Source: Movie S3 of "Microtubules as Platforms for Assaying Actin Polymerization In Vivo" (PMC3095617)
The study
The authors develop an assay in living cells in which candidate actin-nucleating proteins are fused to a microtubule-binding domain (MBD, from the C-terminus of human MAP4), and ask whether actin filaments assemble on microtubules.

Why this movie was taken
It shows the construct with EGFP and MBD only, lacking the VVCA domain of N-WASP (the part that activates Arp2/3 complex) used in the companion construct. A mouse melanoma B16-F1 cell co-expresses EGFP-MBD and mCherry-actin and is filmed live by epifluorescence. The two panels show the same cell side by side in greyscale: left, "MBD" (EGFP-MBD, designed to bind microtubules); right, "Actin" (mCherry-actin, which reports where actin is). Scale bar 5 µm. The clock at lower right is in seconds; no number is visible in the first frame and the last reads 290. There are 29 frames, so probably about 10 s apart, but the interval is not stated for this movie.

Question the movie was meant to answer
How does the distribution of actin compare with that of the MBD construct over time?

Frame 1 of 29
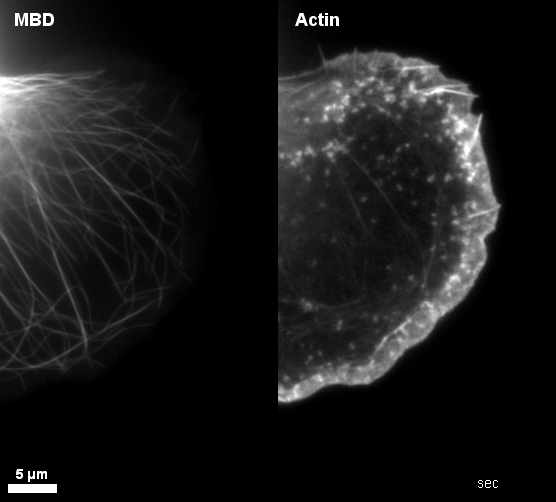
This B16-F1 melanoma cell keeps two filament systems largely in separate territories. Its microtubules, decorated by EGFP-MBD, fan out from a dense region deeper in the cell, probably near the organizing centre, and many curve or cross near the periphery. Most appear to end behind the actin-rich margin. There, mCherry-actin fills a lamellipodium roughly 2-3 µm wide. In such cells, Arp2/3 complex, activated by WAVE, is known to nucleate branched filaments at the membrane; their growth pushes the edge outward while the network flows rearward and disassembles.

Brighter bundles, some reaching the edge like microspikes, lie within or beside this band, and an arc-like bundle runs along part of its rear. Numerous actin puncta cluster behind the margin and scatter inward; they may be endocytic or vesicle-associated actin, but this label cannot identify them.

The experiment asks whether the microtubule-binding domain alone, without VVCA to activate Arp2/3, gathers actin onto microtubules. At the start it does not do so broadly: the dense microtubule array has no matching actin array. The cell interior has only a few faint actin lines, and one frame cannot settle whether any follow a microtubule. Protrusion and turnover also need later frames.

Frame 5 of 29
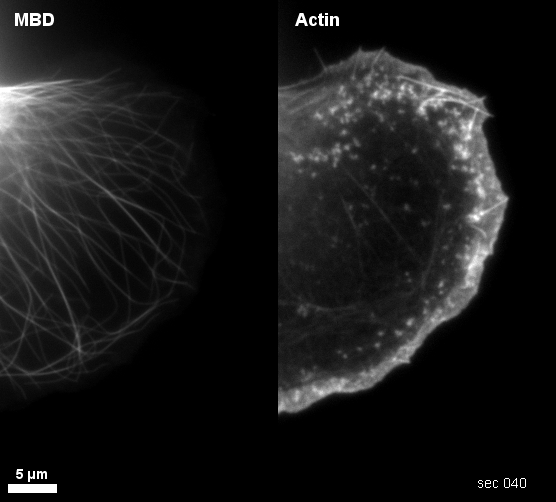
The lamellipodium is protruding unevenly while its actin network turns over. In 40 s the lower margin gains about 1 µm and the notch near the upper-right corner fills in, at roughly 1-2 µm/min. Net advance means actin assembly at the membrane is outpacing rearward flow and retraction there.

The arc-like bundle along the band's rear fragments and is gone by 40 s. The band narrows there, leaving a row of puncta behind it, so disassembly at the rear has probably caught up with growth at the front. Beside the persistent rightmost microspike, a second bundle appears, tilts and bends, while the upper-right bundles swing together. Lateral sweeping by flow and uneven protrusion could do this.

Microtubules also rearrange, and several ends now reach the lamellipodium's rear, yet mCherry-actin still traces no matching array. The interior is not still: the long, faint actin line glides sideways by about 1.2 µm, and by 40 s a thin microtubule overlaps part of it. The dense microtubule region shifts nearly as far in a similar direction, so movement of the cell body probably carries both. One shared stretch shows proximity, not assembly on the microtubule.

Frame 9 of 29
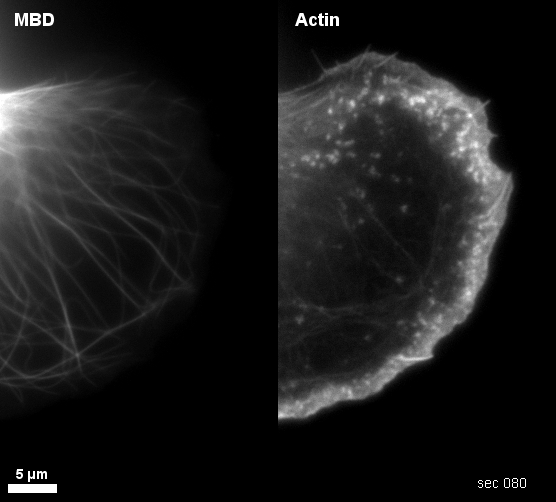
The protrusion now becomes strongest along the lower-right margin, where the lamellipodium gains about 1-1.5 µm in 40 s and its mCherry-actin band widens. New network is therefore filling in faster than the rear is dismantled, reversing the narrowing seen earlier. The microspike there lengthens and brightens while drifting sideways along the edge and tilting, as expected if its bundle is carried within an unevenly growing network.

Beside the rightmost microspike, a notch opens mainly because the flank next to it advances while the notch itself barely moves. That microspike steepens and fades into the margin, and the upper-right bundles break up or lose contrast by 80 s; this frame is softer in focus, so some of that loss may be optical.

Microtubules keep rearranging, some curving along the rear of the actin band or reaching into it, without a matching mCherry-actin trace there. The long interior actin line drifts a further 0.8 µm or so; a thin microtubule overlaps it until about 60 s, but by 80 s it runs between microtubules, so it does not depend on that partner. A fainter line deeper in the cell now lies over a microtubule bundle. The two systems therefore meet locally, while most microtubules remain bare of actin.

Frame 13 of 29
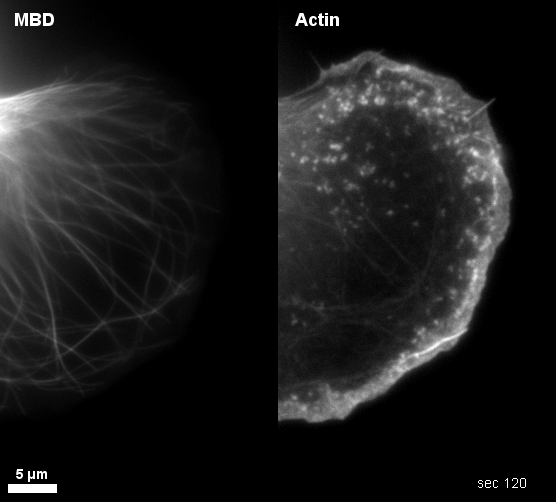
The leading edge is reorganising its bundles sideways as its mesh keeps growing. The lower-right microspike extends to roughly 6-7 µm while its tip travels about 4-5 µm along the edge in 40 s, and it swings from steeply crossing the margin to lying nearly parallel with it. New lamellipodial network fills in on its outer side, so the bundle ends up toward the band's rear. This strengthens the sweeping idea; in other B16-F1 movies, filopodia that move laterally can become myosin II-containing arcs or vanish before reaching the lamella (PMC2910478), but neither fate is visible here yet.

The notch beside the rightmost microspike fills by about 110 s, and by 120 s a bright edge-parallel strand lies behind the refilled margin, probably the same microspike folded over. The bottom margin advances 1-2 µm where it bulges. Along the right flank the band narrows and leaves puncta behind, consistent with disassembly at its rear.

Microtubules bend and shift while the long interior actin line drifts only about 0.5 µm, lying between them. The fainter interior line instead stays over a microtubule bundle, to within about 0.2 µm, as both drift. Equally bright microtubules nearby carry no actin, so this is local association or shared movement rather than a general action of MBD, which still gathers no matching array.

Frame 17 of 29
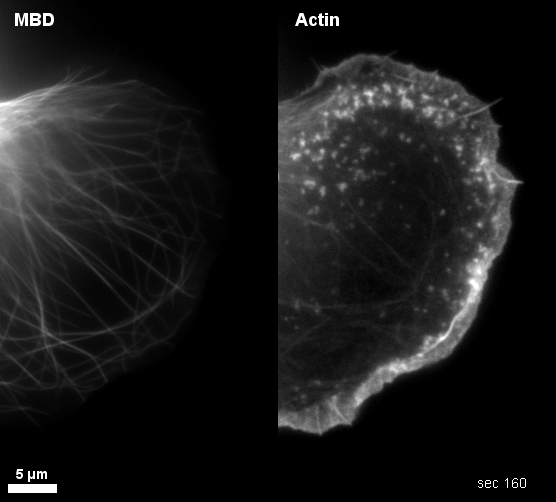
The leading edge now folds the lower-right microspike into its own rear. Until about 140 s its tip still slides along the margin; by 150-160 s the bundle curves along the band's inner boundary, with fresh lamellipodial mesh outside it. This makes visible the arc-like fate left open earlier. Growth ahead of the bundle, combined with rearward flow, probably buries it; whether myosin contracts it cannot be judged from this label.

New bundles form as this one is removed. A microspike emerges on the right flank from about 140 s and projects beyond the edge by 160 s, while short transverse bundles cross the bottom lamellipodium. That bottom margin gains about 1 µm, but the stretch beside it stalls and becomes a notch, so protrusion remains locally controlled.

Microtubules shift and bend, and the long interior actin line drifts by less than 0.5 µm between them. Deeper in the cell, a thin actin line gains contrast from about 130 s, and by 150-160 s part of it coincides with a microtubule bundle. Actin cables and microtubules may be linked there or share a route through the thicker cell body. This is one line among dozens of bare microtubules, so MBD alone still does not redirect actin assembly broadly.

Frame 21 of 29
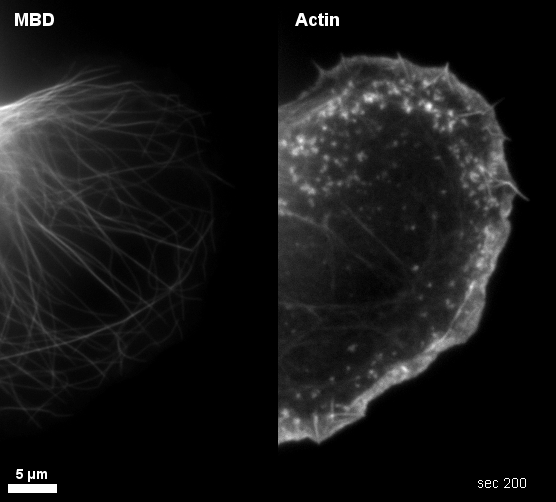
The cell now dismantles the folded microspike and the rear of its lamellipodium while the front keeps growing. From 170 s the arc thins and dims, leaving a fine, straighter strand by 200 s as mesh widens outside it. Loss of filaments is the likely cause, though sideways spreading could contribute. Farther along, the band's rear breaks into puncta by about 180 s as the notch ahead of it fills; a short bundle at the bottom margin bends until one arm lies nearly parallel to the edge.

The right-flank microspike lengthens and tilts as the notch beside it fills. From 170 s a microtubule runs into its base, and by 180-200 s it overlies the shaft, ending about 2 µm short of the actin tip. Because the microspike came first, capture or guidance of the microtubule along actin, known in other cells, fits better than nucleation on it.

The most prominent curved microtubule has no actin counterpart, and the long interior actin line barely moves. The thin line deeper in the cell roughly doubles in contrast and remains aligned with its microtubule bundle, so local co-alignment persists even though MBD alone recruits no actin array.

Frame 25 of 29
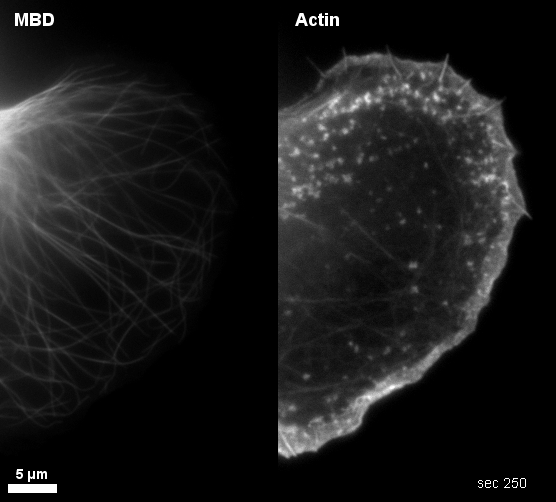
The leading edge finishes taking apart its folded bundles and folds in new ones. The fine strand left by the lower-right microspike is gone by 220 s, supporting disassembly, and the lamellipodium there narrows as its margin stalls. A bottom-margin bundle lies parallel to the edge by 220 s, then breaks into curled remnants behind the mesh, while new bundles appear in the bottom margin from 230 s. That margin gains over 1 µm; the stalled stretch beside it brightens by 250 s, from denser actin or a thickened, ruffling edge.

The right-flank microspike's tip slides about 2 µm along the edge as mesh fills in around its shaft. The microtubule on that shaft dims but stays with it, its own tip shifting by about the same 2 µm. Matched movement makes chance overlap less likely, but physical linkage is unproven because the shared network could carry both.

The prominent curved microtubule has left its former path without a matching actin change. The long interior actin line drifts only about 0.5 µm, while the deeper line stays aligned with its microtubule bundle. MBD alone still gathers no actin array.

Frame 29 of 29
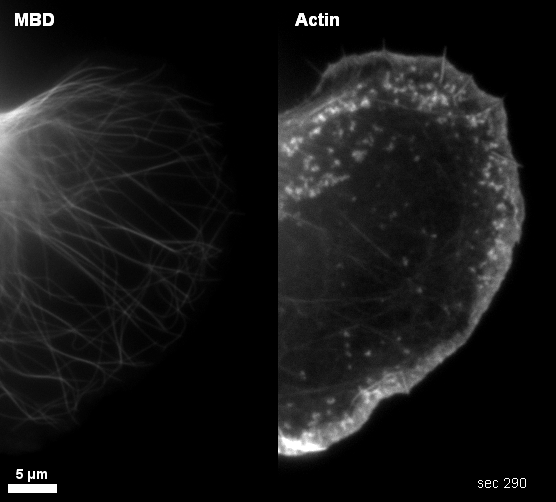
The leading edge keeps renewing itself by absorbing one set of bundles as another forms. The right-flank microspike bends and shrinks into the margin by 280 s as mesh fills in around it. The microtubule that had followed it is last traced there at 260 s and no longer reaches the edge by 270 s. A different microtubule, running straight outward from deeper in the cell, ends at this site through 290 s. The follower's departure as the bundle collapses is compatible with linkage but could be coincidence; the newcomer shows that a microtubule can reach the edge without a visible bundle.

The bright, stalled stretch widens, advances by about 0.5 µm at most and gains a small pointed bundle by 270 s, with curved strands behind it. Renewed Arp2/3-driven growth is probably carrying older filaments rearward. The bottom margin instead stops advancing while its bundles merge into an intense strip; a blurred halo at 270-280 s suggests a lifted ruffle, though compaction is possible.

Microtubules rearrange again, while the interior actin lines hardly shift. Through 290 s, EGFP-MBD marks microtubules without assembling a matching actin array, as expected if MBD alone cannot activate nucleation; attributing nucleation to VVCA requires the companion movie.

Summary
This B16-F1 cell advances by continually renewing the actin in its lamellipodium, while its microtubules rearrange mostly behind it. In such cells, Arp2/3 complex is known to build the branched mesh at the membrane while older filaments flow rearward and disassemble. Over 290 s, the bottom margin gains about 5-6 µm and the right flank about 2.5-3.5 µm. The concave flank beside the microtubule-dense region retracts about 3 µm, so advance is partly directional. Growth is local: notches open and fill, and the band narrows where its rear breaks into puncta (40 and 180 s).

Bundles turn over within this mesh. The lower-right microspike lengthens by 80 s, sweeps along the edge until about 140 s, folds behind new mesh by 160 s and is gone by 220 s. Others follow, and the bottom margin ends as an intense, probably ruffling strip. EGFP-MBD microtubules bend and repeatedly change course, a few reaching the edge.

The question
Actin and MBD keep largely different distributions throughout. EGFP-MBD marks a radiating microtubule array, whereas mCherry-actin concentrates in the lamellipodium, microspikes and puncta. In the cell interior, fine structure in the two channels is nearly uncorrelated at every time sampled (0.00-0.07), against 0.82-0.84 in the companion MBD-VVCA movie, where actin traces the microtubules. This clearly answers the question for this cell: MBD alone builds no matching actin array.

Overlaying the panels shows isolated exceptions. A faint interior line follows a microtubule bundle at about 50-180 s, and a deeper line does so from about 150 s to the end. The long interior line overlaps a microtubule only at about 40-60 s. It glides about 4 µm in all, half of it before 80 s, probably carried with the cell body. Equally bright microtubules show no actin, so signal leaking between channels is unlikely; shared routes or crosslinking are possible.

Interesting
The lower-right microspike folds into an arc and disappears within about two minutes (80-220 s). In other B16-F1 cells, laterally moving filopodia either vanish or gain myosin II and become lasting arcs (PMC2910478). Here it vanishes; whether its filaments are reused is a guess. Photoactivated actin would trace them, and myosin II labelling with blebbistatin would test contraction.

A microtubule enters the right-flank microspike at 170 s, moves about 2 µm with it until 250 s and is gone from the edge by 270 s as the microspike collapses. Another microtubule then reaches the same site. Actin may guide and hold microtubules at the edge, or both may be carried by one network. Confidence is low to moderate. Two-colour TIRF with EB3, with and without spectraplakin depletion, could test this.

Actin puncta persist behind the margin, and some form a row deep in the cell by 290 s. The companion MBD movie shows the Arp2/3 subunit p16B at the edge and in similar puncta, so some may be Arp2/3-built patches such as endocytic sites or vesicles; their identity here is unknown. Clathrin, cortactin and endosome markers would identify them; nocodazole would test microtubule dependence.

